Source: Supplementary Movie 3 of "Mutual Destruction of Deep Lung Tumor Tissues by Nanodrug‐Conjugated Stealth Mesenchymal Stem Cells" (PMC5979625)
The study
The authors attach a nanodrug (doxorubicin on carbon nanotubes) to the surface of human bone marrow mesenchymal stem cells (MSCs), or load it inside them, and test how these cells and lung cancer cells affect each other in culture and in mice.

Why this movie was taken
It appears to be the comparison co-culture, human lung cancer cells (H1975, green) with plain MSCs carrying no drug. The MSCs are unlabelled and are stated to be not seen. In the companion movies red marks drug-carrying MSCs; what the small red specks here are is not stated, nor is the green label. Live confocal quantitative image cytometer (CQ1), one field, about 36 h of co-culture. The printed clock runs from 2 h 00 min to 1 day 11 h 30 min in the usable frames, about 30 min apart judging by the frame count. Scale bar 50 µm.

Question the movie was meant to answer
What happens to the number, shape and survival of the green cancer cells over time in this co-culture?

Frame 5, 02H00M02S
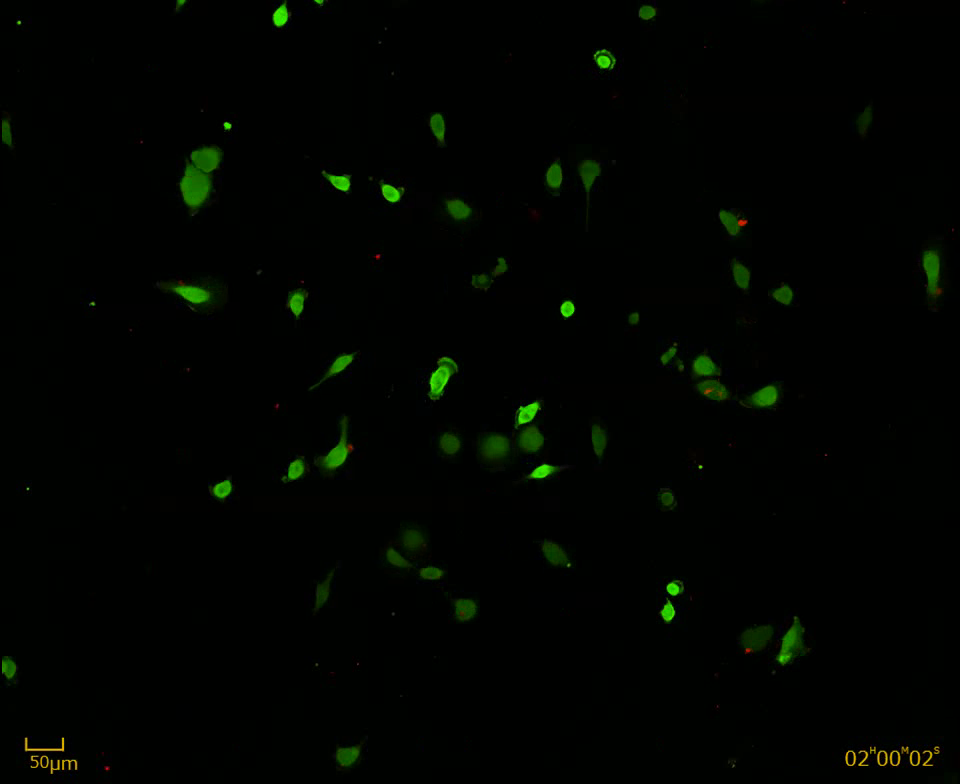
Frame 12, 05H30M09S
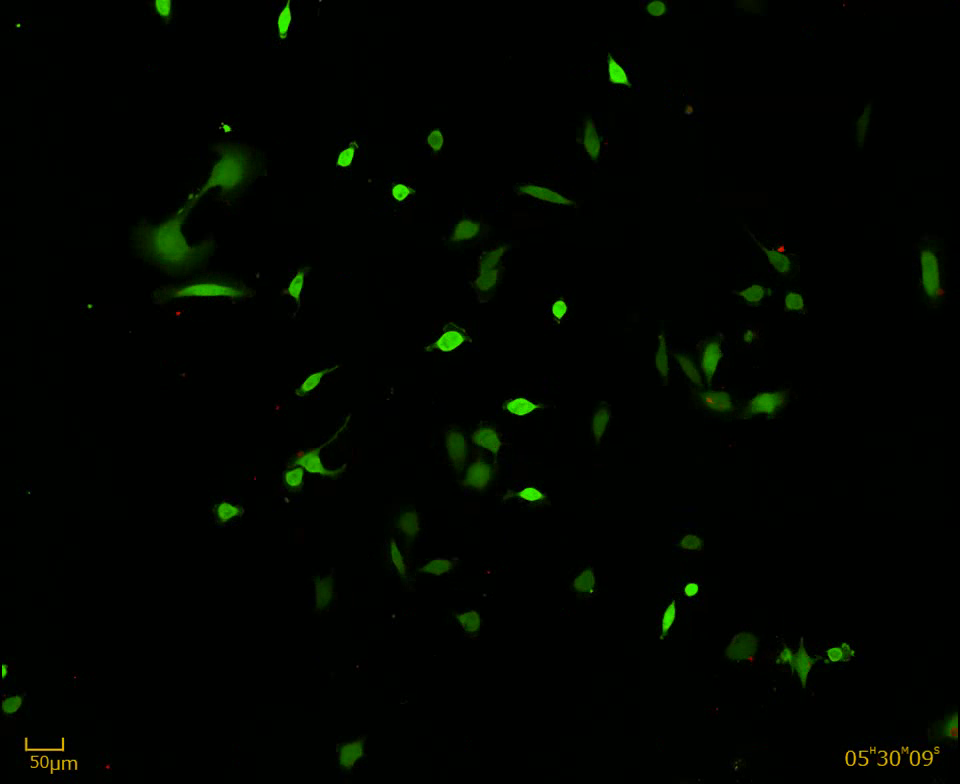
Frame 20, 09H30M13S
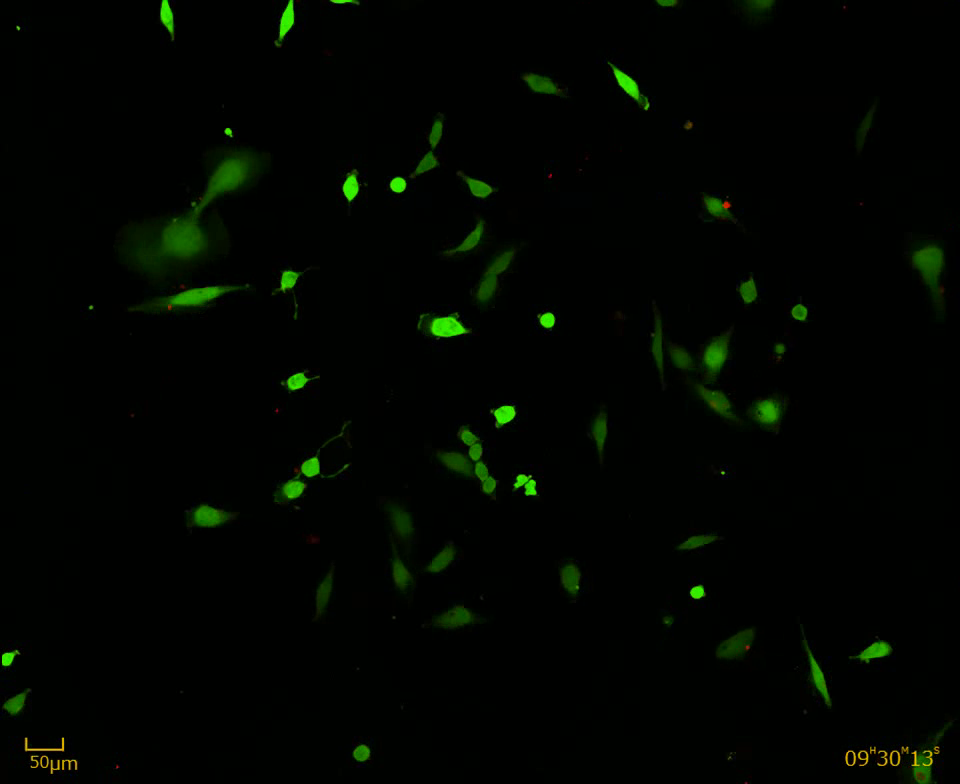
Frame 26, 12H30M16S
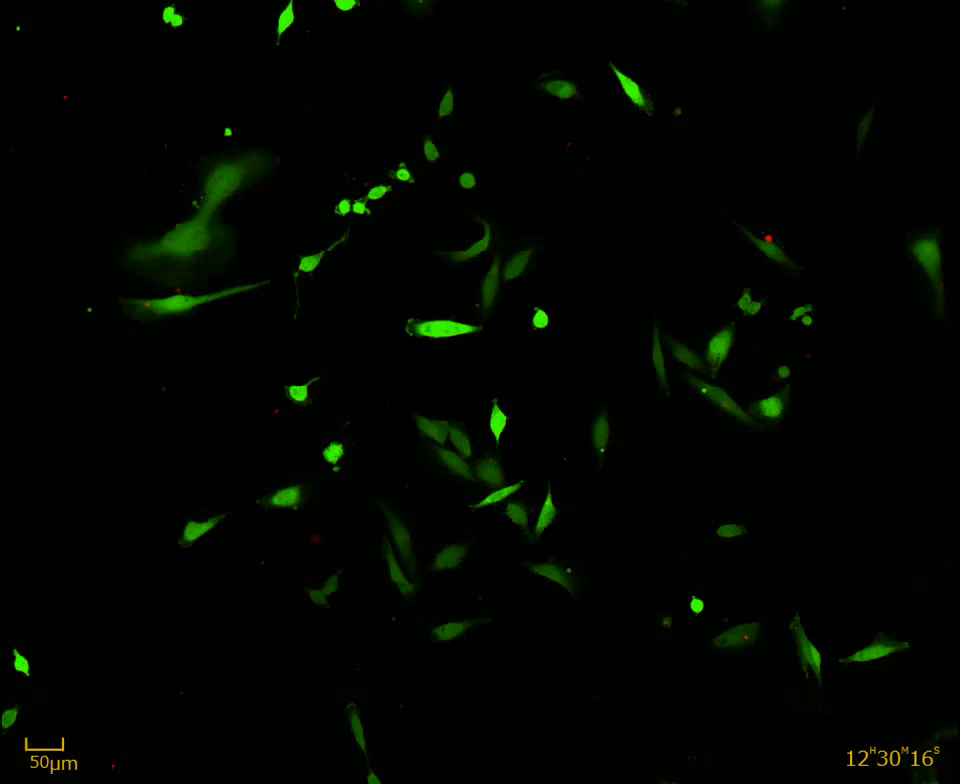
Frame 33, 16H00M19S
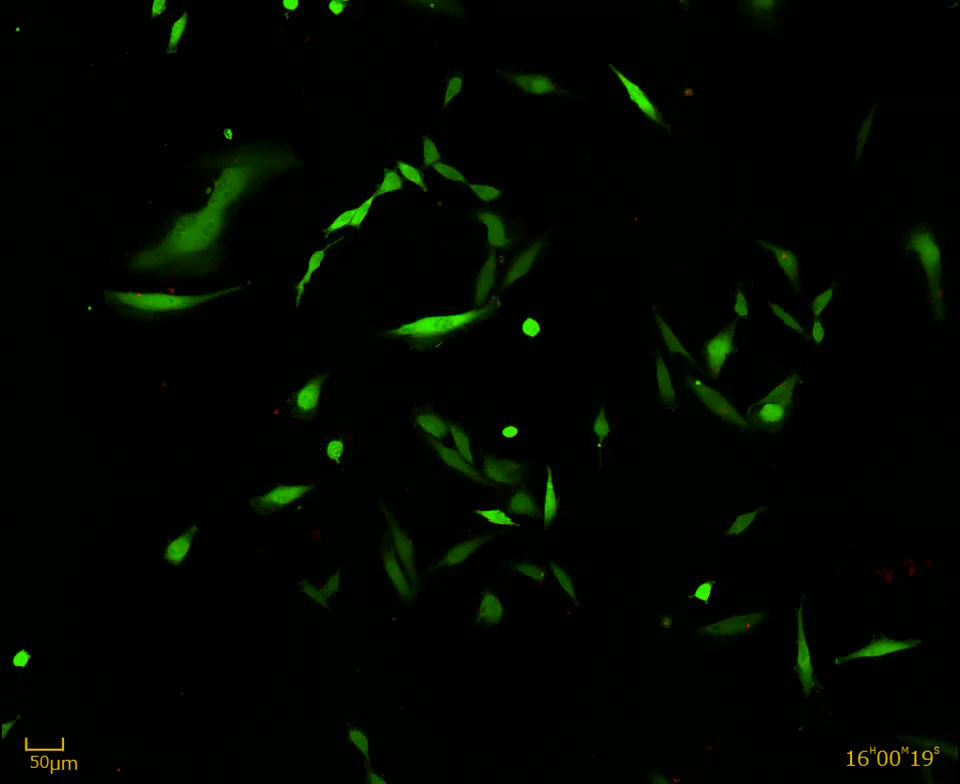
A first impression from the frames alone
The two cancer cells that most clearly carried a red speck for hours both later rounded, fragmented and died. Seen: a red speck stays on or beside the star-shaped cell from 2 h to about 9.5 h. That cell then withdraws its processes, turns lumpy, sheds fragments and loses its fluorescence by 17.5-18 h. A bright red speck also moves with the dim spindle above the right-hand group from 2 h until that cell rounds (about 18 h) and breaks up (about 22 h), and red remains among the fragments. The notes followed both deaths and set the specks aside without linking them. Inference: the specks could be drug carrier or carrier debris (so the drug-free assignment would be wrong or incomplete), toxic dye aggregates, or debris and autofluorescence that collect on cells already unwell. Counter-evidence: the long spindle below the giant cell has red specks beside it at several times and still divides at about 27.5 h. With two cells this is a lead, not a rate.

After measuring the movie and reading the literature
Red specks do not reliably mark doomed cells
In one film, two of the seven cancer cells seen carrying a red speck died, but five others lived or divided, one of them with the dead cell's own speck, and at least four cells without specks died as well, so the specks cannot be said to predict death.

What cannot be settled comes first: the specks' nature and position (no spectrum, no z-stack) and any rate beyond one field. What can be settled is whether carriers in this field all died. They did not: 2 of 7 did.

Both deaths are real. The dim spindle picks up a bright speck between frames 1 and 2, moves with it (correlation 0.97-0.98), rounds at about 17.5-18 h and breaks up at about 22 h with red among the remains. The star-shaped cell has a speck in 20 of 20 frames, then withdraws its processes, turns lumpy and fades.

Five other carriers survive. A lower-right cell keeps a speck in 61 of 61 frames. The left spindle carries specks, divides and leaves two intact daughters. Two more cells with red from frame 1 are alive at the end, though their specks grow faint. A neighbour of the dead spindle takes up its very particle at frames 54-56 and is alive with it in 17 of 17 frames. That last case covers only 8.5 h, less than the spindle itself survived, so it argues against quick harm only.

Cells also die without specks: four clear cases, a probable fifth and an ambiguous giant cell. Carriers against about 43 others gives p = 0.25-0.31, and 0.07-0.10 if only the four best-tracked carriers count. The paper's own cytometry shows 7-8% apoptotic cancer cells with plain MSCs at 24-48 h, so background death is expected, although the movie caption says none.

One measurement goes against me. The two dead carriers had the largest specks by area (57 and 35 px against 12-32; one-sided p = 0.048, found after the fact). Summed red does not separate them: the surviving neighbour ranks second. Slow harm by large clumps therefore stays possible, at about 10%.

The specks do not show that the movie is the drug condition: no red MSC bodies are seen, and green objects increase at all three thresholds, as the plain-MSC curve does in Fig. 5c. A trace of stray carrier is not excluded.

Most likely the cells collect particles from the dish and a background fraction dies. Uptake of dead-cell material by ordinary cells and sharing of particles at division are known. The finding was a selection of the two carriers that died.

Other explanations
1. Size-dependent harm: large clumps (stray carrier, dye or debris) kill slowly, small ones are tolerated. For: area ranking of A and B; A's long delay. Against: post hoc, n = 7, F is alive with the same clump, and summed red does not separate the dead. About 12%.
2. Any red speck is lethal drug. For: red marks drug carriers in the companion movies. Against: C carries one through 61 measured frames and D divides with specks. About 3%.
3. Debris gathers on cells already unwell. For: cannot be excluded for B, which has its speck from frame 1. Against: A spreads and moves for about 16 h; C and D take up specks and stay healthy. About 6%.
4. The movie is the drug condition. For: red particles are present. Against: no red MSC-like body seen, and green objects rise 49 to 63 at one threshold, 50 to 56 and 46 to 64 at the others, the direction of the plain-MSC curve in Fig. 5c, not the drug curve. About 3%. This does not exclude contamination by a little carrier.
5. Video compression. Colour blocks and masking by bright green affect speck visibility, but the rounding and fragmentation last many frames. About 1%.

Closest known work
Nearest opened: PMC6695441 (passages): non-professional phagocytosis, 21 normal cell lines tested and cancer cells, including lung, cited as engulfing cells. Same: ordinary cells take up material from dead neighbours. Differs: whole dead cells, no red specks, no fate scoring.
PMC7671523 (opened, passages): nanoparticles are shared, often unequally, between daughters; like D, but with known particles.
PMC5979625 (source, opened): drug transfer then death in the drug arm; nothing on specks in the plain arm.
PMC5712531, PMC8241180 (search abstracts only): efferocytosis by non-professional phagocytes; doxorubicin-loaded MSCs.
Left as new: only the anecdote of one particle passing from a dead cell to a living neighbour (1 event), of a known kind.

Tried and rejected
Automatic cell tracks failed for B after frame 21 and for E, so those fates are by eye. Nearest-track lookup could not separate D's second speck. Fisher tests under eight groupings gave p = 0.07-0.31; none reaches 0.05, but none excludes an effect. Speck area is reduced by masking on bright green, so the size ranking is rough. Red was not compared across movies, because exposure, display scaling and zoom differ or are unknown. Brief passing contacts were not counted as carriage, so some non-carriers may have touched specks.

